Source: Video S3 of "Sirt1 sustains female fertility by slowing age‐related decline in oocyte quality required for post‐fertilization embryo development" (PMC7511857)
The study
The authors delete exon 4 of Sirt1, part of its catalytic domain, only in growing mouse oocytes (Zp3-Cre), and compare young and aged females with controls for oocyte maturation, embryo development and fertility.

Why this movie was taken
It is the control for the aged group, a live oocyte from an aged OoSirt1+/+ female (Sirt1 intact; floxed, no Cre). The oocyte, stripped of its surrounding cells, was released from the meiotic inhibitor IBMX and matured in culture. Red: H2B-RFP, chromosomes (from injected cRNA). Green: SiR-tubulin dye, microtubules (far-red dye shown in green). Grey: brightfield. Single panel, confocal timelapse. Printed clock in h:min, 00:00 to 13:30; 55 frames, so about 15 min apart. The matching figure counts time from germinal vesicle breakdown; whether this clock does too is not stated. No scale bar. The female's exact age is not given for this movie.

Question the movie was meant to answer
How do the microtubules and chromosomes behave during in vitro maturation of an aged control oocyte, as a reference for aged oocytes lacking functional Sirt1?

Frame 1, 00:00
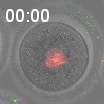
This is a fully grown mouse oocyte from an aged female with intact Sirt1, held in prophase of meiosis I until IBMX washout. IBMX keeps cAMP high and so holds Cdk1 inactive; once it is removed, Cdk1–cyclin B normally dismantles the nucleus (the germinal vesicle) and condenses the paired homologous chromosomes. Mouse oocytes lack centrioles, so microtubules grow from many acentriolar organizing centres and around the chromosomes, then sort into a bipolar spindle. That spindle moves to the cortex, where anaphase I sends half the homologues into a small polar body. With age, cohesin loss loosens chromosome pairs and segregation errors rise, so this cell sets the aged baseline against which loss of Sirt1 function is judged.

Here the oocyte has not built a spindle: SiR-tubulin shows no organized array in the cytoplasm, only specks mostly outside the cell, on or around the zona pellucida, probably dye particles. H2B-RFP still occupies a broad, nucleus-sized territory near the cell centre, with a denser band but no separate condensed chromosomes. A pale, rounded body inside that territory is probably the nucleolus, so the germinal vesicle is probably still intact, although I can't see its envelope. The oocyte is round, with no polar body, so meiosis I lies ahead.

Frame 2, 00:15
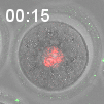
The oocyte is still at the threshold of meiosis I: its chromatin has rearranged within the nuclear territory but has not yet gathered into the compact mass of chromosomes that a spindle would hold. The H2B-RFP territory keeps about the same width and central position. Its denser chromatin, a slanting band before, now forms separate clumps, and its outline is rounder. The pale, probably nucleolar body is still there, so the germinal vesicle is most likely intact.

The reshuffling could reflect early condensation, but rotation of the nucleus or a slight focus change would look similar. In other mouse oocytes, actin-driven cytoplasmic motion jostles the nucleus and its chromatin, and the shifted granules here would fit such stirring. SiR-tubulin still shows no organized array around the chromatin, so spindle assembly is not yet detectable.

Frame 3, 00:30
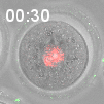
The oocyte is still in prophase or only just leaving it: its chromatin keeps rearranging inside the nuclear territory, and visible spindle assembly has not begun. H2B-RFP fills the middle and one flank of the territory more evenly than 15 minutes ago, although the picture has also brightened since 00:00, which makes gaps harder to judge. The territory has not narrowed or moved, so the chromosomes have not gathered.

Its margin has become ragged on the side nearest the granule cluster, which could suggest an envelope giving way. But the pale, probably nucleolar body persists within the chromatin and the territory is slightly larger rather than smaller, so I would not date breakdown from the margin; nuclear rotation or focus explains it as well. Granules around the chromatin have again changed places, so the cytoplasm is still being stirred. SiR-tubulin shows no array around the chromosomes, so any microtubules there are too sparse to detect.

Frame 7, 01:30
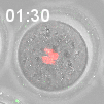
The oocyte has most likely broken down its germinal vesicle and gathered its condensing chromosomes, committing to meiosis I. H2B-RFP fills a rounded, nucleus-sized territory until 01:00. At 01:15 it has drawn into two dense masses, each over a pale rounded body that is probably nucleolar, but it still covers about nine-tenths of its earlier area. By 01:30 both pale bodies are gone and the chromosomes form one compact, sharp-edged, lobed cluster, with a little under two-thirds of the 01:00 area. Loss of the nucleolar bodies together with this abrupt collapse fits Cdk1–cyclin B dismantling the lamina and envelope, freeing the bivalents and letting unbound H2B-RFP disperse. A focus shift alone would not readily explain the sharper, denser cluster.

I would place breakdown at about 01:15–01:30, so this clock probably does not start at it. Individual bivalents are still unresolved. SiR-tubulin shows only a few specks at the cluster, too close to background to call microtubule growth, so chromosome gathering precedes any detectable spindle. In human and pig oocytes actin cables cluster the chromosomes at this stage, but mouse oocytes are reported not to form such a cluster (PMC10014578), so I can't say what force gathers them here.

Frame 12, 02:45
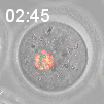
The oocyte has begun spindle assembly: microtubules are growing among the chromosomes and the compact cluster is opening into individual bodies. SiR-tubulin over the chromosomes rises steadily from 01:30, to about ten times its starting level by 02:45. By then it also fills the gaps between chromosomes, which argues against H2B-RFP bleed-through, while the H2B-RFP mass has loosened into small bodies, probably bivalents, around a tubulin-containing interior. So the few specks I set aside at 01:30 may have been the first microtubules.

In other mouse oocytes, Ran-GTP around chromatin and acentriolar organizing centres build a microtubule ball, and chromosomes are pushed to its surface before poles form. The partly ring-like layout here fits that early prometaphase stage, about 1.5 hours after probable breakdown; no poles or aligned plate are visible.

The cluster also shifted off-centre between 01:30 and 02:00, to nearly a third of the way to the cortex, while the oocyte stayed put. With no bipolar spindle yet, cytoplasmic stirring is likelier than directed spindle migration.

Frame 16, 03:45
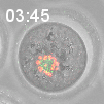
The oocyte is now building a microtubule ball and carrying its chromosomes on the outside of it, about 2.5 hours after probable breakdown. SiR-tubulin, only specks between chromosomes at 02:45, becomes a nearly continuous meshwork filling the interior by 03:30–03:45. H2B-RFP bodies, probably bivalents, meanwhile go from scattered across the cluster to a ring around that meshwork, with a few still inside. The cluster widens steadily, its chromosomes moving outward by about a quarter over the hour while its centre clears, as expected if growing microtubules displace chromosomes outward.

This strengthens the earlier ball-with-surface-chromosomes reading. The ring could be a section through a chromosome-coated shell or a prometaphase belt seen end-on; in other mouse oocytes that belt forms as kinesin-5 begins to make the spindle bipolar (PMC12457643). I see no focused poles, so bipolarity is unresolved. The cluster shifts a little sideways but ends no further from the cell centre, and granules shift too, so this is still no evidence of directed spindle migration.

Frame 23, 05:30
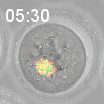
The oocyte is strengthening its microtubule array while its chromosomes lose their ring arrangement, about 4¼ hours after probable breakdown. H2B-RFP bodies, mostly peripheral at 03:45, appear increasingly across the tubulin-filled interior from 04:00 to 04:30. By 05:15–05:30 they and a SiR-tubulin signal about twice as strong overlap across most of a mass roughly a quarter narrower, so microtubules have probably become denser around the chromosomes.

In other mouse oocytes, a prometaphase chromosome belt fills inward as kinetochores gain attachments and bivalents congress to the plate. Seen end-on, that would look like this, which modestly favours the belt reading of the earlier ring. But a ball with chromosomes on its surface, tilted or cut nearer its face, would also fill the centre. With no poles or edge-on plate in view, I would not call metaphase.

The mass remains off-centre with only slight displacement, so directed migration to the cortex is not evident. Scattered granules have gathered into fewer, darker clumps, perhaps organelle regrouping, though focus could contribute.

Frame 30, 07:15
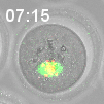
The oocyte now has a bipolar spindle, about six hours after probable breakdown. Until 06:30 the H2B-RFP bodies, probably bivalents, stay spread over a round, tubulin-filled mass. From 06:45 SiR-tubulin pushes past them on two opposite sides, and by 07:15 it forms a barrel with broad, chromosome-free ends and a central chromosome band. In other mouse oocytes, kinesin-5 slides antiparallel microtubules apart to stretch the ball while organizing centres sort to its ends, and that could be happening here.

However, a spindle already bipolar but viewed end-on could have turned into the plane. The chromosome band is about as tall as the earlier round mass was wide, which fits turning, but elongation at constant width would look the same. So I can't date bipolarity, or call it delayed.

The band is still thick, with bodies at its edges, so chromosomes are probably still congressing, in prometaphase. The spindle has shifted slightly along its long axis, roughly parallel to the nearest cortex, so cortical migration isn't yet evident.

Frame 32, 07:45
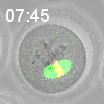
The oocyte now holds its chromosomes on a metaphase-like plate across a longer bipolar spindle, about 6.5 hours after probable breakdown. H2B-RFP is still a broad band with outlying bodies at 07:30, but by 07:45 it forms a narrow plate of similar height, flanked by broad SiR-tubulin-filled halves. Bivalents congressing as their attachments stabilise could do this. However, the plate narrowed within 15 minutes while the spindle appeared longer and changed angle, so a tilted plate turning edge-on probably contributes. That favours the earlier reading of a spindle rotating into view, with alignment possibly predating this frame. A small H2B-RFP patch beside the plate could be an unaligned bivalent or part of a tilted plate.

The spindle has swung and moved steadily along its long axis, bringing its leading pole closer to the cortex. This could be the start of migration, which actin and formin-2 drive in other mouse oocytes, but its centre has barely neared the cortex. Homologues show no separation, so anaphase I has not begun.

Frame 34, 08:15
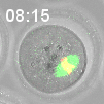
The oocyte is now moving its meiosis I spindle toward the cortex, about seven hours after probable breakdown. The whole SiR-tubulin array and its chromosomes advance steadily over both 15-minute steps, so the spindle's centre now lies about halfway from the cell centre to the surface, and its leading pole is close to the cortex. The oocyte stays put and the granule clumps do not travel with the spindle, favouring directed migration over general stirring. In other mouse oocytes, formin-2 and Spire-dependent actin drives this, enabling a very unequal division. The spindle is still swinging and lies obliquely to the nearest cortex.

The H2B-RFP plate is not tight: it looks thicker than at 07:45, with a bulge toward the leading half and chromosomes at one edge with little tubulin. Alignment may be incomplete, or the plate may have tilted as the spindle turned, so its narrowness at 07:45 was weak evidence for finished congression. The patch beside the plate then is no longer distinct. No two separating chromosome masses are visible, so anaphase I has not begun.

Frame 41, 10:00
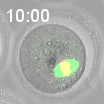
The oocyte is holding its homologues together in meiosis I, about 8¾ hours after probable breakdown, while its spindle turns but makes little net progress toward the cortex. The spindle tips steeper by 08:30–08:45, then swings back past its earlier angle by 09:30 and settles, with its centre still about halfway out. So the advance at 08:15 has paused, and whether that run was sustained directed migration is less certain. The spindle still lies obliquely to the nearest cortex, and uneven actin pushing or weak anchoring could make it pivot.

The H2B-RFP plate keeps its bulge through 09:00, then becomes more even by 09:45–10:00, with one small chromosome edge still protruding. Bivalents are probably still correcting attachments, though rotation could also smooth the outline. The SiR-tubulin array shortens by about a tenth by 09:15 and has regained most of that length by 10:00, more likely tilt during the pivoting than lasting remodelling. In other mouse oocytes, checkpoint signalling and slow attachment maturation hold APC/C back at this stage; here anaphase I has not begun.

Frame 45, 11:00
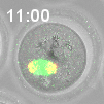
The oocyte has entered anaphase I and is separating its homologues, nearly ten hours after probable breakdown. H2B-RFP stays in one plate through 10:30, thickens along the lengthening spindle at 10:45 (early separation or tilt), and by 11:00 forms two sets at opposite ends of a SiR-tubulin-filled midzone. APC/C has probably triggered securin and cyclin B destruction, freeing separase to cut arm cohesin. One set has a ragged inner edge, but no chromosome is clearly stranded in the midzone; smaller laggards or missegregation can't be excluded.

The spindle also travelled along its long axis, starting by 10:45 and mostly between then and 11:00, to the opposite side of the oocyte. So the pole I called leading at 08:15 was not committed to its cortex. Granule clumps shifted too, but did not travel with the spindle, arguing against whole-cell rotation. Actin-driven pushing or streaming could power this. The ragged set now lies closer to the cortex, with no polar body yet.

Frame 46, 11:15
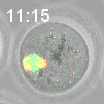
The oocyte is driving its anaphase I spindle into the cortex, and the surface there may be starting to protrude. Over 15 minutes the leading homologue set goes from a clear gap to almost touching the surface, while the oocyte shifts slightly the other way, so the spindle moved through the cytoplasm. In other mouse oocytes, falling Cdk1 activity at anaphase onset triggers formin-dependent actin that pushes the spindle into the cortex and makes it protrude, largely without Arp2/3 (PMC6168559); that may be happening here. A pale, granule-poor area with a curved inner edge has appeared around the leading set and midzone, perhaps such a protrusion lying above or below the section. No bulge or furrow breaks the oocyte's outline yet.

The two H2B-RFP sets look closer together than at 11:00. Homologues would not normally re-approach, so the spindle has probably tilted out of the plane. SiR-tubulin remains dense in the midzone, but the inner set's outer rim has little, fitting shortened polar microtubules. Both sets have uneven inner edges, yet no chromosome is clearly stranded; tilt could hide a small laggard.

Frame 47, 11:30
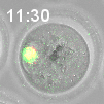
The oocyte's anaphase spindle has most likely turned until it points nearly along the line of sight, so its two homologue sets now lie over each other beneath the cortex. H2B-RFP, in two sets with a tubulin-filled midzone at 11:15, forms one bright mass larger than either set was. Homologues freed from arm cohesion would not normally rejoin, so this strengthens the tilt reading; one set moving out of focus is less likely, but possible.

The spindle has also slid along the cortex, while the central granule clumps regrouped without following it. Uneven actin-driven pushing or cortical pulling could swing a spindle that is not yet firmly anchored. SiR-tubulin rims the mass mainly on its cortical side, probably midzone or polar microtubules seen obliquely.

The pale area has travelled with the chromosomes, and a second curved contour now runs just inside the neighbouring surface. Together these suggest that the cortex is bulging above or below the focal plane, where a spindle pointing along the line of sight would push it. No closing furrow or separate polar body can be made out, and lagging chromosomes cannot be judged in this view.

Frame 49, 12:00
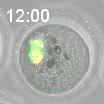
The oocyte is probably extruding its polar body out of the focal plane, about an hour after homologues first separated. By 11:45 the spindle has swung out of its end-on view, showing one H2B-RFP set at one end and SiR-tubulin beyond it. By 12:00 a second, smaller set shows near the other end with dense tubulin between, which supports tilt rather than rejoining homologues at 11:30.

At 11:45 a curved boundary encloses clear cytoplasm at the tubulin-rich end. It is about 30% as wide as the oocyte, a size that fits a forming polar body. By 12:00 its sharp edge has left view, but the pale cytoplasm remains, most strongly around the smaller set, so the bulge has probably moved out of focus rather than retracted. The oocyte's own outline is still round, as it would be with the bulge lying over or under the cell, and in this view I can't see whether a furrow has closed.

The sets look unequal, but a tilted, partly out-of-focus set would too, so I would not call missegregation.

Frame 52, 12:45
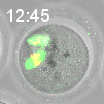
The oocyte has left anaphase I and is building a separate microtubule array around each homologue set, about 1¾ hours after separation began. At 12:15 SiR-tubulin spreads sideways from both sets while they remain connected. By 12:30 a gap divides the arrays, and by 12:45 it is wider, with only sparse tubulin left from the midzone. The lower array is clearly bipolar, like a meiosis II spindle, with H2B-RFP in a central band; the upper is spindle-like, with weaker, patchier chromosomes. Cdk1 activity has probably risen again, with Ran-GTP around each set nucleating microtubules without an intervening nucleus.

The upper set is probably in the polar body, lying over or under the oocyte. Pale cytoplasm now coincides with the upper array, while the lower array sits in cytoplasm as dark as the rest of the oocyte. Extruded polar bodies in this study's other oocytes are likewise paler than the oocyte and filled with SiR-tubulin. Both arrays still fall within the oocyte's round outline and no dividing membrane is resolved, so failed or reversed cytokinesis remains possible but less likely.

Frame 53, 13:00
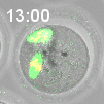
The oocyte is moving its two homologue sets further apart, each now with its own microtubule array and with little left of the anaphase midzone between them. The lower SiR-tubulin spindle has slid away and turned steeper, keeping its bipolar shape and a central H2B-RFP band, so its chromosomes are probably aligning as in early metaphase II. The upper array has moved outward to lie along the oocyte's rounded edge, but its chromosomes are spread along much of it, which fits prometaphase, weak biorientation or a tilted view.

The opposite movements suggest that little still mechanically couples the arrays. The pale cytoplasm has moved outward with the upper array, nearly all of which it contains, and has gained a sharp outer margin. That is what a polar body sliding round the oocyte toward its rim would show, so the upper array is probably inside it. Two spindles in one cytoplasm could also be carried apart by actin-driven flow, but such a pale compartment around only one of them would then be unexplained. Whether the connection to the oocyte is fully cut can't be seen.

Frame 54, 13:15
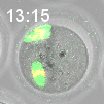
The oocyte is tightening chromosome alignment in its lower, metaphase II-like spindle while the two arrays continue to part. Its H2B-RFP, slanted and irregular at 13:00, now forms a compact band straight across the middle of the SiR-tubulin barrel, as expected if kinetochores are gaining balanced attachments to both poles. The spindle also swung, so the plate turning edge-on could explain part of the neater band.

This spindle slid further from its partner and now lies roughly along the nearby cortex. The nearest granules shifted the same way but less, suggesting that cytoplasmic flow, probably actin-driven, contributes without explaining all the movement.

The upper array has moved out with its pale compartment until about a tenth of it lies beyond the oocyte's circular outline. A spindle inside an undivided oocyte would have to stay within that outline or push it out locally, so this strongly favours a polar body now coming into profile at the oocyte's edge. Its chromosomes sit more centrally but still form no clear plate.

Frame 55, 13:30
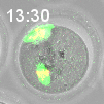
The oocyte ends the movie with one meiosis II-like spindle of its own and a second microtubule array most likely inside its polar body, about 12¼ hours after probable breakdown. The lower spindle has lost the neat plate: H2B-RFP now forms a thicker band with a projection toward one pole, and the SiR-tubulin barrel looks slightly shorter. Some chromosomes may be off the plate, but tilt would thicken the band and shorten the barrel together, so I overstated tightening alignment at 13:15. The spindle also moved inward from the nearby cortex while the nearest granules mostly stayed, so it is not firmly anchored there.

The upper array has spread along the oocyte's edge into a lens shape, its chromosomes still without a plate. It fills the pale compartment and reaches further beyond the oocyte's outline, as microtubules packed into a flattened polar body would; polar bodies in this study's other oocytes take the same tubulin-filled form. The division therefore looks unequal and complete enough to keep the two sets apart, although the membrane between them is not resolved and full abscission can't be confirmed.

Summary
This aged control oocyte, with Sirt1 intact, condensed its chromosomes, built a spindle without centrioles, separated its homologues and most likely extruded a polar body. The germinal vesicle probably broke down at about 01:15–01:30, when the nucleolar bodies vanished and H2B-RFP collapsed into a compact cluster; Cdk1–cyclin B normally drives this once IBMX is removed. Microtubules grew among the chromosomes from about 01:45, and by 03:45 a SiR-tubulin ball carried the bivalents around its edge. A bipolar spindle was visible by 07:15 and a metaphase-like plate by 07:45, though rotation into view means either could have formed earlier. The spindle then shifted and pivoted without settling at the cortex, probably pushed by actin. Homologues separated between 10:45 and 11:00, as the spindle crossed to the opposite side of the cell; APC/C and separase normally trigger this step. A pale protrusion appeared around the leading set at 11:15 and showed a curved boundary at 11:45. By 12:45 each set had its own microtubule array: a bipolar one in the oocyte and one in the pale compartment, which moved to the oocyte's rim by 13:30.

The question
The movie answers most of it. Microtubules and chromosomes followed the expected order: chromosome gathering (01:30), microtubule ball with peripheral bivalents (03:45), bipolar spindle (07:15), metaphase-like plate (07:45), anaphase I (11:00), polar body protrusion (visible 11:15–11:45) and a meiosis II-like spindle (12:45–13:30). Anaphase came nearly ten hours after probable breakdown. The plate kept a bulge or outlying chromosomes at 08:15 and still had a protruding edge at 10:00, but tilt prevents firm judgement of alignment. No chromosome was clearly stranded at 11:00, although small laggards and segregation accuracy remain unresolved. One oocyte cannot define the aged baseline, and without the mutant this movie says nothing about what Sirt1 does.

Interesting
First, the spindle's leading pole neared one cortex at 08:15, yet the spindle crossed the oocyte during anaphase (10:45–11:15). In other mouse oocytes, formin-driven actin pushes the spindle again after anaphase begins, and this can compensate for failed earlier migration (PMC6168559); that could have rescued the unequal division here. I am confident of the crossing, unsure of the cause. Imaging F-actin in 3D, with formin or Arp2/3 inhibition, would test this.

Second, the polar body formed largely out of the focal plane, so at first both arrays seemed to lie within one round oocyte. Pale cytoplasm followed only the upper array from 12:15, and from 13:15 about a tenth of that array lay beyond the oocyte's outline, as a polar body coming into profile would show. Failed cytokinesis is now the less likely reading, but the dividing membrane is not visible. A membrane dye with z-stacks would show when it closed.

Third, the polar body's array spread into a lens with no chromosome plate, while the oocyte's spindle stayed bipolar. Confinement in a flattened, small cell could explain this, as could different pole organization. The contrast is fairly clear at 13:30, its cause speculative. Pericentrin and kinetochore labelling, with 3D reconstruction, would help.

